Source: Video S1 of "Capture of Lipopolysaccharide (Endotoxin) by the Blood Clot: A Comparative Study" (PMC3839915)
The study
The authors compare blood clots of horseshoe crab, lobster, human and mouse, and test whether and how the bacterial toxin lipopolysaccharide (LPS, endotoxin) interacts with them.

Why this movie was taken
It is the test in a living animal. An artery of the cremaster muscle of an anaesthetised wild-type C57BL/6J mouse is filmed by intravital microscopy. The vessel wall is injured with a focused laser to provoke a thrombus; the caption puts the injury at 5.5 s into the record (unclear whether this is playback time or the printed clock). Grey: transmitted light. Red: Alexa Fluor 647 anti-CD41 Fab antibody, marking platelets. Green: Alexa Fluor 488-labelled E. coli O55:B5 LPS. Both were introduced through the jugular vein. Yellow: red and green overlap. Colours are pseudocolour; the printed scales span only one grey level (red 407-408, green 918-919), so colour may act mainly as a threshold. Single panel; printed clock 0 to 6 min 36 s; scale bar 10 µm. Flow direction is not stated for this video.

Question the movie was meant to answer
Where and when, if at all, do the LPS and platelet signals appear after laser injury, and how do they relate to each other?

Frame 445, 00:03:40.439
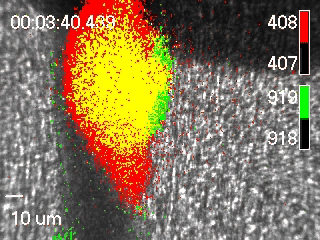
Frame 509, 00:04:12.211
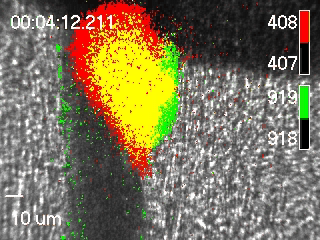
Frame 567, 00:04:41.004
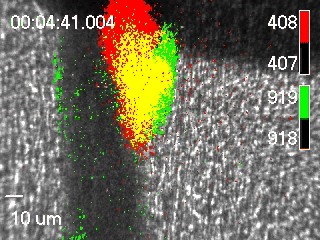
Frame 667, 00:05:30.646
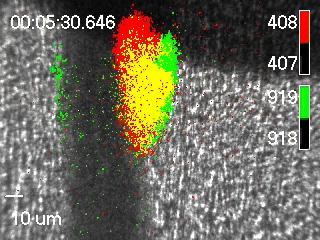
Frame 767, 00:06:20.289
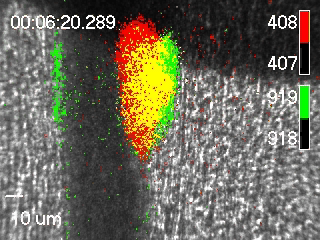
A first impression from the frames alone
The LPS-only fringe sharpens into two lobes flanking one point of platelet-wall contact. Seen: early LPS-only signal is a diffuse speckled cloud. From about 3 min 40 s it becomes a compact crescent on the abluminal side. In many frames (e.g. 479, 525, 662, 730) an upstream and a downstream lobe are separated by a point where CD41/LPS overlap reaches the wall. The fringe stays while the clot shrinks from the lumen side. The notes call it a fringe but do not explain its shape. Established: in other laser-injury work, fibrin and coagulation activity can extend along endothelium beyond the platelet mass. Inference: the lobes could be a cross-section of a ring of LPS-binding surface (activated endothelium, fibrin or exposed matrix) around the lesion, with platelets gripping mainly at its centre. They could also appear as contraction pulls platelets off the wall and leaves LPS behind. Laser-induced autofluorescence around the burn is the main ordinary alternative.

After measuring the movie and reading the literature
Toxin label flanks a fixed platelet foothold
In one mouse clot the labelled bacterial toxin lies along the injured wall on both sides of a fixed knob of platelets; the pattern is already there two minutes before the late period, when it only enlarges, and the paper already reports toxin at the clot-wall interface.

What cannot be tested comes first. No fibrin, endothelium or matrix was labelled, no thrombus without LPS is shown, and there is one plane, one movie, one thrombus. Binder and ring shape therefore stay inference.

The shape itself is real. In the late record an LPS-only rim on the tissue side is split by a knob of platelets touching the wall: 169 of 170 usable frames, against 7 of 170 on the lumen side by the same score. The platelet outline is notched on both sides of the knob while the LPS outline is smooth.

The timing is only half right. In the sampled windows of frames 201-445 the same lobes are present in 86 of 91 usable frames, with none of 91 on the lumen side and the gap at nearly the same rows. They did not arise at 3 min 40 s. They did enlarge then, from about 260-440 to 730-900 pixels, and became denser, as platelets withdrew. Contraction or simple uncovering could explain that enlargement, not the original pattern. Later the lower lobe shrank again.

Before the refocus I cannot claim the pattern by measurement. A peg is visible by eye in frames 85-105, but a green cloud surrounds the platelets and the lumen control passes in 51 of 64 frames. A first sign that LPS spared the future knob failed when columns were matched. The contrast between an early cloud and a late crescent is also unsafe: focus was lost from 1:19 to 1:30 and tissue texture never matches across it.

Best reading: LPS coats a stretch of injured wall and platelets root at one place within it. The lobes remain after three clear falls in platelet area. Against this, red pixels in the lobes exceed background, so sparse platelets or blur remain possible. Autofluorescence is not excluded: green is faintly on both walls before injury and rises on the opposite wall, and the paper's pre-LPS controls are described but not shown. Its plotted laser spike, however, fades before a slower rise.

The paper reports LPS at the clot-wall interface and suggests fibrin; Fig 3B appears to plot this movie and shows LPS outlasting platelets. In the same model phosphatidylserine flanks the lesion along the wall and vitronectin coats injured endothelium. What remains new is a shape: two LPS lobes around one fixed platelet root, in a single clot.

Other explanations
1. Contraction pulling platelets off the wall. As sole origin ~10%: lobes are present at 201-400, before the late shrinkage. As cause of the enlargement near 445 ~45%: it coincides with CD41 retreat; equally, platelets may simply stop covering the sheet. Against: no correlation with CD41 area after 500.
2. Autofluorescence (laser burn, elastic lamina), ~20% as a major part. For: faint green on walls before injury and a rise on the uninjured wall (40 px, later 150-640, partly when the clot reaches it); green precedes red. Against: Fig 3B shows a spike near 5 s returning to baseline, then a slower rise; green in the later lobes strengthens over minutes. Pre-LPS control thrombi are in the Methods, results not shown: not excluded.
3. Weak CD41 below threshold in the lobes, ~25%. For: mean P(red) 0.15-0.27 against 0.001 in muscle; at frames 630-700, 0.211 at 5 px and 0.106-0.061 at 7-11 px versus 0.069 and 0.019-0.002 on the lumen edge. Against: falls with distance and does not fill the lobes. Flank blur or sparse platelets both fit.
4. Refocus plus thresholding as main cause of the cloud-to-crescent change, ~60%. It does not explain the area step at 445, which is within one epoch.
5. Channel shift, ~5%: one fixed shift would not give lobes both sides of a knob where both edges coincide.

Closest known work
Nearest: PMC3839915 (source, opened): same LPS fringe at the wall, same suggested binder; what is left as new is the two-lobe shape around one fixed platelet knob, in one thrombus.
PMC10231993 (opened): same laser model; phosphatidylserine proximal and distal to the injury on the wall, not in the platelet aggregate, also with platelets blocked. Same flanking geometry, different probe, no LPS.
PMC5321760 (opened): vitronectin on injured endothelium without platelets, persisting past 200 s; different ligand.
PMC8445961 (opened): platelet pedestals anchored to adventitia with platelet-free gaps; vein puncture, electron microscopy, no LPS.
PMC3681659 (opened): fibrin at the thrombus base when bleeding occurs, fibrin cap on the lumen side; no LPS.
PMC10231982 (not opened; search abstract): commentary on the TMEM16 work.

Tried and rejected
Withdrawn after checking: that the lobes are measurably present from 10-20 s (lumen control passes 51/64 early) and that LPS first spares the knob (matched columns). First registration failed on a library argument. A single registration reference was rejected because texture does not match across the refocus; rows are not comparable across it. Knob position against the tissue corner was inconclusive: offset ~2 to ~17 px, the detector follows the clot body when large. Fixed position is claimed only from frame 201 on. Of six CD41 falls detected, the one at 151 runs into the refocus, the one at 51 is in the early epoch and the one at 757 coincides with poor tissue match, so three are used. No repeated decoded frames.

